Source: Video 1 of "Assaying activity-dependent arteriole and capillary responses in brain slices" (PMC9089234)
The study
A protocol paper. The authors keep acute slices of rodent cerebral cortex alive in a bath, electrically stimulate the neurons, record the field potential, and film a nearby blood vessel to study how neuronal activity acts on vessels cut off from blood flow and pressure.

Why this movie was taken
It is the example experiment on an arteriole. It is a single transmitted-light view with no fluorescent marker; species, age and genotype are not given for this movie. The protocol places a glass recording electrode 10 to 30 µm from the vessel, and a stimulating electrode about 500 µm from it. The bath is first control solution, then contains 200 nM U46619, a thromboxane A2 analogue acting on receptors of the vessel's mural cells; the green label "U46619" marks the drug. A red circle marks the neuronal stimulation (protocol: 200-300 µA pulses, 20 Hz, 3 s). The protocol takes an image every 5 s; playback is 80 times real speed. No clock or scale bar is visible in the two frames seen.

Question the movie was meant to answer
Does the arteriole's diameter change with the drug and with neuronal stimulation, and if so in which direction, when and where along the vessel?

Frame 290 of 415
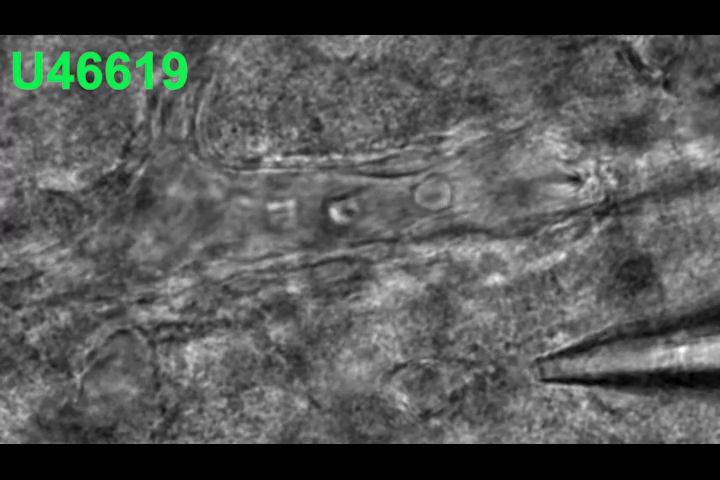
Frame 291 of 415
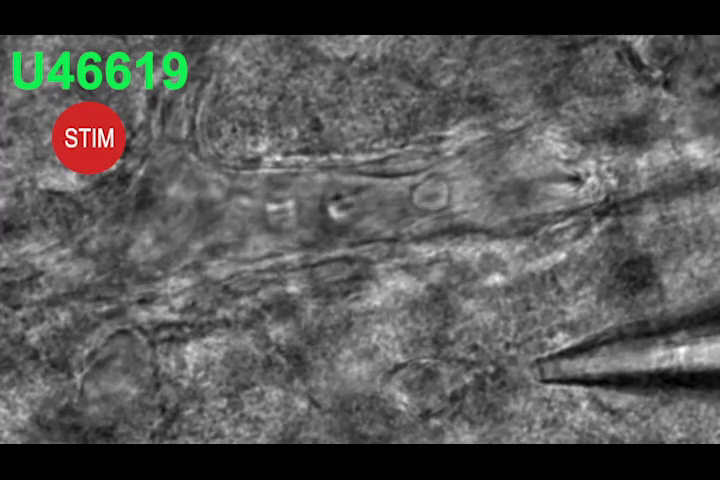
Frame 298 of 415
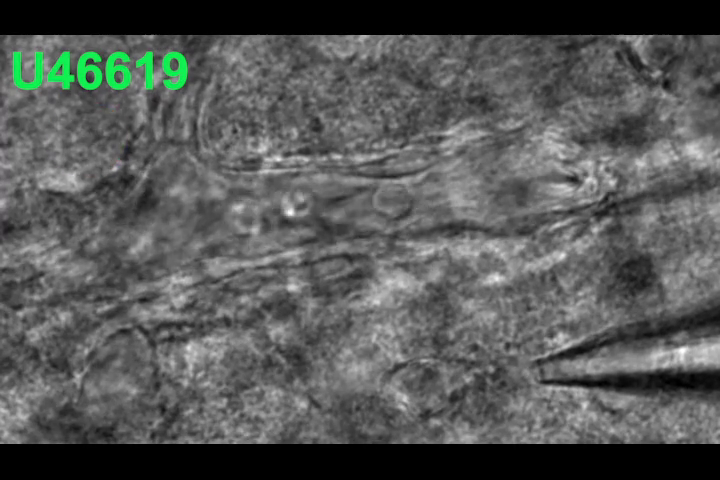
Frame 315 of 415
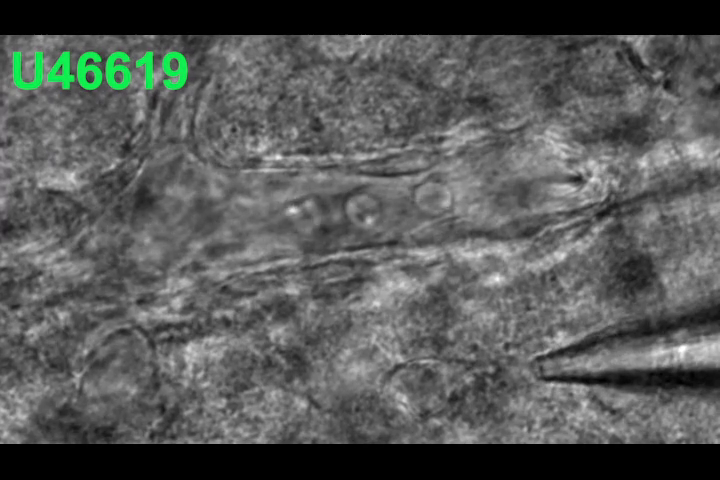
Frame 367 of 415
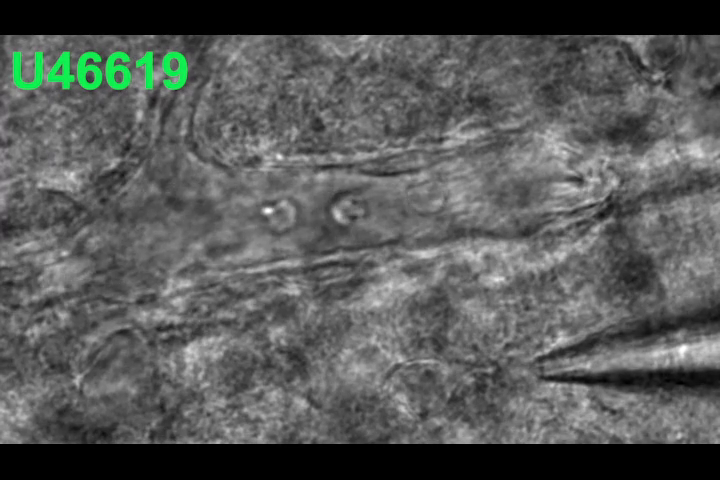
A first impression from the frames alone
One stimulus evokes two opposite wall responses: an abrupt brief constriction, then a dilation that overshoots and lasts minutes. Seen in frames: the lower wall moves inward within a few images of the mark, on top of U46619 tone. It then moves out past its pre-stimulus position, and the three red cells are pushed one way and then drawn back beyond where they started. Passive decay of a constrictor would stop at the starting width, so a second, slower process seems needed. Inference: a fast signal (potassium, direct depolarisation or a fast peptide) and a slower dilator (prostaglandins, nitric oxide or astrocyte lipids) may act on the same muscle. The background predicts no direction, and this is one trial on one vessel.

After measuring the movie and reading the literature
Brief squeeze, then lasting widening after one stimulus
After one burst of electrical stimulation, a drug-narrowed brain arteriole squeezed a little further for about half a minute and then partly reopened for several minutes, a sequence the authors' own diameter plot already shows.

This is one stimulus on one arteriole, with no blocker, no repeat and no drug-free control, so the cause of what follows is untested. What is seen is clear. The arteriole was slowly narrowing in U46619 when the stimulus mark appeared. The wall facing the pipette then moved inward at 16 of 16 usable points (above three times the pre-stimulus scatter at 13), with its trough 20-26 s after the mark. It then crossed its starting position and went outward at 16 of 16 (above that threshold at 14), peaking within about 1.5-3 min. Measured between both walls at three sites, the diameter fell 5-9%, rose to 7-9% above its pre-stimulus value and was still 3-4% up at the end. Tissue away from the wall stayed within about 1 px. All three red cells were pushed left and came back; two went clearly past their start. Where the control period could be tracked, the dilation only partly undid the drug's constriction.

The sequence is already published. Figure 7b plots this vessel, with the dip, the rise and the slow fall, in similar size. The text mentions only the dilation. Figures 1, 4 and 5 do not show this response.

That slice arterioles receive both dilator and constrictor messages is known: electrical stimulation dilates them in U46619, and pyramidal-cell firing can constrict them through prostaglandin E2, neuropeptide Y and 20-HETE. A brief constrictor drive outlasted by a dilator is the simplest account, but the movie cannot name either messenger or show that they differ.

The main rival is that current excited the muscle directly and caused the squeeze. The authors warn of this and say it has almost no latency. Here the wall has hardly moved one image after the mark and half-narrowing takes 12-17 s, which favours a relayed signal. Sampling every 5 s and an uncertain pulse time leave direct excitation at about one in four. Spreading depolarization is less likely because the tissue did not move, but brightness was too jittery to exclude a small optical signal. A chance fluctuation is unlikely: in the preceding 40 images the wall's largest comparable step was a quarter as large. Over the longer record one of four tracked points was flagged twice for fast dips, which I did not resolve.

The only other movie, a capillary, dilates with at most a slow small narrowing at one site and does not repeat the finding. Interest is low.

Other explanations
1. Direct electrical excitation of the muscle gives the dip, coupling gives only the dilation: about 27%. For: it starts within two images of STIM, is brief, covers the trackable stretch, and the authors warn of it. Against: half-time 12-17 s and trough 20-26 s for a protocol 3 s train at a protocol 500 um. A slow contraction triggered instantly cannot be excluded.
2. Spreading depolarization: about 8%. For: known to cause multiphasic vessel changes (abstracts). Against: tissue displacement under about 1 px. The brightness test is too weak to help: steps around STIM (up to 1.3 grey levels) lie inside the ordinary image-to-image jitter (95th percentile 3.4), so a small optical signal would be missed.
3. Spontaneous vasomotion coinciding with STIM: about 3%. In the 40 images before STIM, the largest 4-image inward step of the median wall is 0.85 px, against 3.4 px after. Against my reading: over the longer record, individual points show inward steps of 1.4-2.9 px during drug onset, and low400 was flagged twice as a fast dip with recovery; I did not inspect whether those are tracking jumps. The other 3 tracked points had none.
4. Drift, focus or compression: about 2%. Against: still tissue, smooth multi-image course, cells moving with the wall.

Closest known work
Nearest: PMC9089234 (opened, source): same vessel, same dip-then-rise trace in Fig. 7b. Nothing is left as new except numbers along the wall and the cell movements.
PMC3410924 (passages opened): electrical stimulation dilates U46619-treated arterioles in mouse neocortical slices; direction depends on stimulus and oxygen. Differs: 4 min stimulation, diameter every 5 min, so a 30 s dip would be missed.
PMC12017770 (passages opened): pyramidal-cell firing constricts slice arterioles via COX-2 PGE2, NPY and 20-HETE; in vivo dilation precedes constriction. Differs: optogenetic, opposite order in vivo, U46619 only as a later contractility test.
PMC3415676 (passages opened): 5-HT3 receptor activation gives NO dilations in some vessels and NPY constrictions in others; no sequence in one vessel in the passages read.
PMC8947624 (passages opened, abstract title): dilation-constriction competition in U46619-treated cerebellar slices, in capillaries.
PMC8037646, PMC6594042 (abstract openings only, not opened): vessel changes with spreading depolarization.
Ref. 15 of the source and the 2010 endfoot-potassium paper were searched for and not found, so not read.

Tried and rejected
Drift and focus (still tissue). Spreading depolarization by brightness: test insensitive; by tissue movement: none seen. A travelling constriction: lag below sampling. A repeat in the capillary: weak, most sites untrackable. Wide-search tracking dropped at points where it jumped. My first wording that the dilation had mostly returned by the end was wrong: only 5 of 16 wall points had, and diameter stays 3-4% up.

